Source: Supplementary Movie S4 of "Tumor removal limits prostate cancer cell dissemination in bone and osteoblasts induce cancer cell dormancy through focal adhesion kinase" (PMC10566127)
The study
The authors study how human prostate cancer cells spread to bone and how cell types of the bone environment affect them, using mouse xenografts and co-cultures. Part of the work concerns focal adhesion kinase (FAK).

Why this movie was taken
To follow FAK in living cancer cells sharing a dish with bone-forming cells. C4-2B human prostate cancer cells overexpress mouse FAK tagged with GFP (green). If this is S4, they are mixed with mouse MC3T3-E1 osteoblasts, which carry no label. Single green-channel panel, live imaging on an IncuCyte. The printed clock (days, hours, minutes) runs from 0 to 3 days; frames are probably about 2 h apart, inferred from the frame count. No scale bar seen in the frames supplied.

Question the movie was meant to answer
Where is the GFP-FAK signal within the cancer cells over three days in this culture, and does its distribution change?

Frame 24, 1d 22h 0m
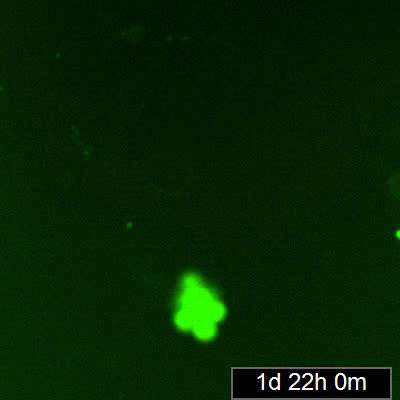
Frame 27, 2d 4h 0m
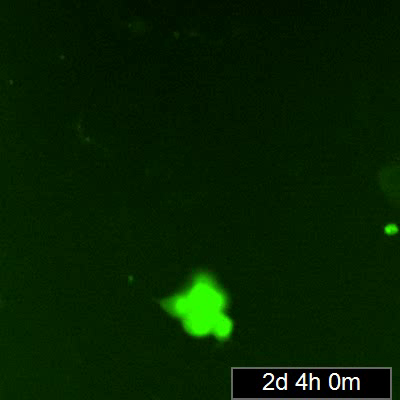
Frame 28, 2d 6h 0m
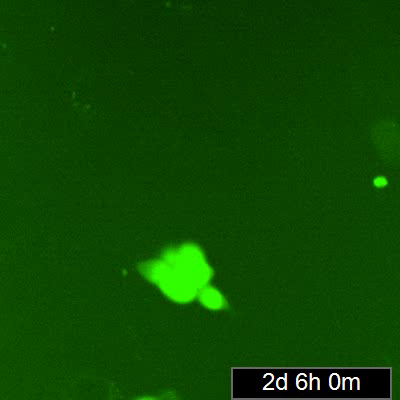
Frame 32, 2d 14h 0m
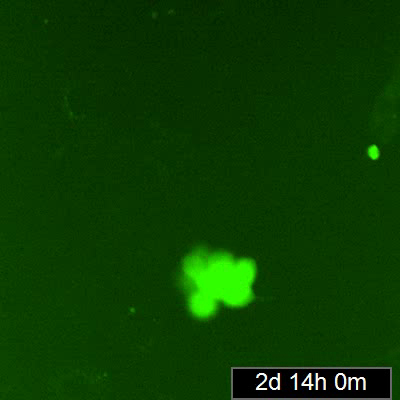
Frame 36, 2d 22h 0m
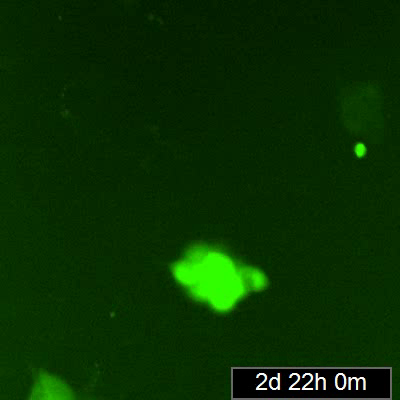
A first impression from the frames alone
Late flattened cells show GFP-FAK peaking in compact nucleus-sized ovals instead of a dark nucleus. Seen: at 58-60 h several cells drop below saturation, and each has one compact bright oval in paler cytoplasm, with no adhesion spots. The dim cell earlier had a paler centre and brighter rim, and my notes record darker nuclei in spread cells cultured alone. Known: FAK can enter the nucleus, for example after loss of anchorage or FAK inhibition. Inference: this culture, repeated weak anchorage or a high FAK level may shift FAK toward the nucleus. Against this, a piled cell is thickest over its nucleus, and diffuse GFP would then peak there too. The dim and bright cells are also different cells.

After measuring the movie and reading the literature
Bright FAK nuclei beside osteoblasts, already reported
Two or three cancer cells in one cluster, probably grown with bone-forming cells, show the adhesion protein FAK brightest in an oval where the nucleus should be; the source paper already reports this, and this movie cannot show that the signal moved there or why.

C4-2B prostate cancer cells carrying GFP-FAK often show the nucleus as a dark hole in a bright cell when cultured alone, with vehicle, or with OP-9 cells. The question was whether cells in the osteoblast dish reverse this late in the movie.

The tests that would settle it cannot be run: there is no nuclear dye, no volume marker and no unsaturated exposure. What can be measured covers 2-3 cells of one cluster. At 58 h two ovals peak near 148 grey levels above background and fall to 104 and 77; one at 60 h and an edge cell at 70-72 h repeat this, 24-48% above base in all. Frame 29 and the other visible ovals did not pass, and the two at 58 h share an envelope, so 'each cell has one' is only partly confirmed.

The contrast with controls rests on dark holes. The detector found none in 38 frames here, and 36, 31, 22 and 7 sightings in S3, S5, S6 and S1; S2, with FAK inhibitor, gave one. Readable area is smaller here, sightings repeat cells, and about 6-8 would be expected at the rates of S3, S5 and S6. Against my reading, a bright-dome detector fired more often in the controls (150-176 in S3, S5 and S6, against 11 here). It mixes round and overlapping cells with true ovals and was not sorted, so I do not claim that controls lack bright ovals. A dim cell in this same dish also has a pale centre early on.

Thickness is weakened as a rival, not excluded: one stretched cell on OP-9 reads 206-109-204. Nuclear location remains an inference, about 70%.

'Late' is not supported. Compact saturated ovals are visible at 34-42 h, when these cells first stretch. Earlier they are round and clipped, so no movement into the nucleus is seen. Cause is untested: osteoblast contact, lineage or expression level, and weak anchorage all remain. The cluster appears to come from one bright cell, though lineage was not tracked; bright-rimmed dark nuclei in other movies argue against brightness alone.

The paper reports the finding: osteoblast co-culture increases nuclear translocation of GFP-FAK compared with cells alone or with OP-9, and Fig 6D prints ovals beside a dark-nucleus control. FAK entering nuclei after inhibition or detachment is known in other cancers.

What is left is a caution. This movie illustrates the state in one clipped cluster; it does not show the translocation. A ratio to a free red protein with a nuclear dye, in many lineages from seeding, would decide it.

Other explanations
1. Thickness over the nucleus in piled cells (25%). For: widefield, piled cells, and many bright domes in controls. Against: dark holes in S1, S3, S5 and S6; S6 profile 206-109-204, one cell.
2. Lineage or expression level as the cause (30%; compatible with nuclear signal). For: the cells that can be judged sit in one cluster that appears to grow from one bright cell (inferred from the frames, not tracked); a stable lentiviral population, no cloning found in passages read; the dim cell has a pale centre. Against: bright-rimmed holes in S3, S5, S6 and S1, 10, 12, 4 and 6 sightings. A second bright cell at frames 34-37 is cut by the frame edge.
3. Free GFP cut from the fusion (10%). No GFP blot in Fig 6. Against: dark nuclei in other movies of the same line.
4. Weak anchorage rather than osteoblasts (20%). For: repeated rounding here; detachment drives FAK into nuclei. Against: nothing measured; rounding also occurs in controls, but their bright ovals were not scored.
5. One binucleate cell or overlapping cells at frame 30 (10%): shared envelope; the edge cell at 36-37 argues against it as the whole answer.

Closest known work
Nearest: PMC10566127 (source, opened by passages): same movie, same claim; it gives an image and no measurement found. Nothing new remains except the caution that this movie is clipped and shows no shift.
PMC9163754 (opened by passages): PF-271 raises nuclear FAK with G1 arrest in melanoma; kinase-dead FAK accumulates in the nucleus, wild-type is mainly cytoplasmic. Drug, not osteoblasts.
PMC4407832 (opened by passages): FAK goes nuclear on adhesion loss or inhibition; GFP-FAK fractionated in breast cancer cells.
PMC8874710 (review, opened by passages): nuclear FAK after detachment, stress or kinase inhibition.
PMC13025769: title and opening only.

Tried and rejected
Hole count contaminated by the printed clock, redone with it masked. Bright-dome count: fired more in the controls; not usable as a contrast and not sorted by cell shape, so it is reported as unfavourable. Checks failed on code errors. Faint right-hand cell too dim and compressed. Two S3 line profiles may cross more than one cell and were not used. My first version said control cells lack bright ovals and that nearly all assessable cells descend from one cell as if shown; the first is withdrawn, the second is now marked as inference.

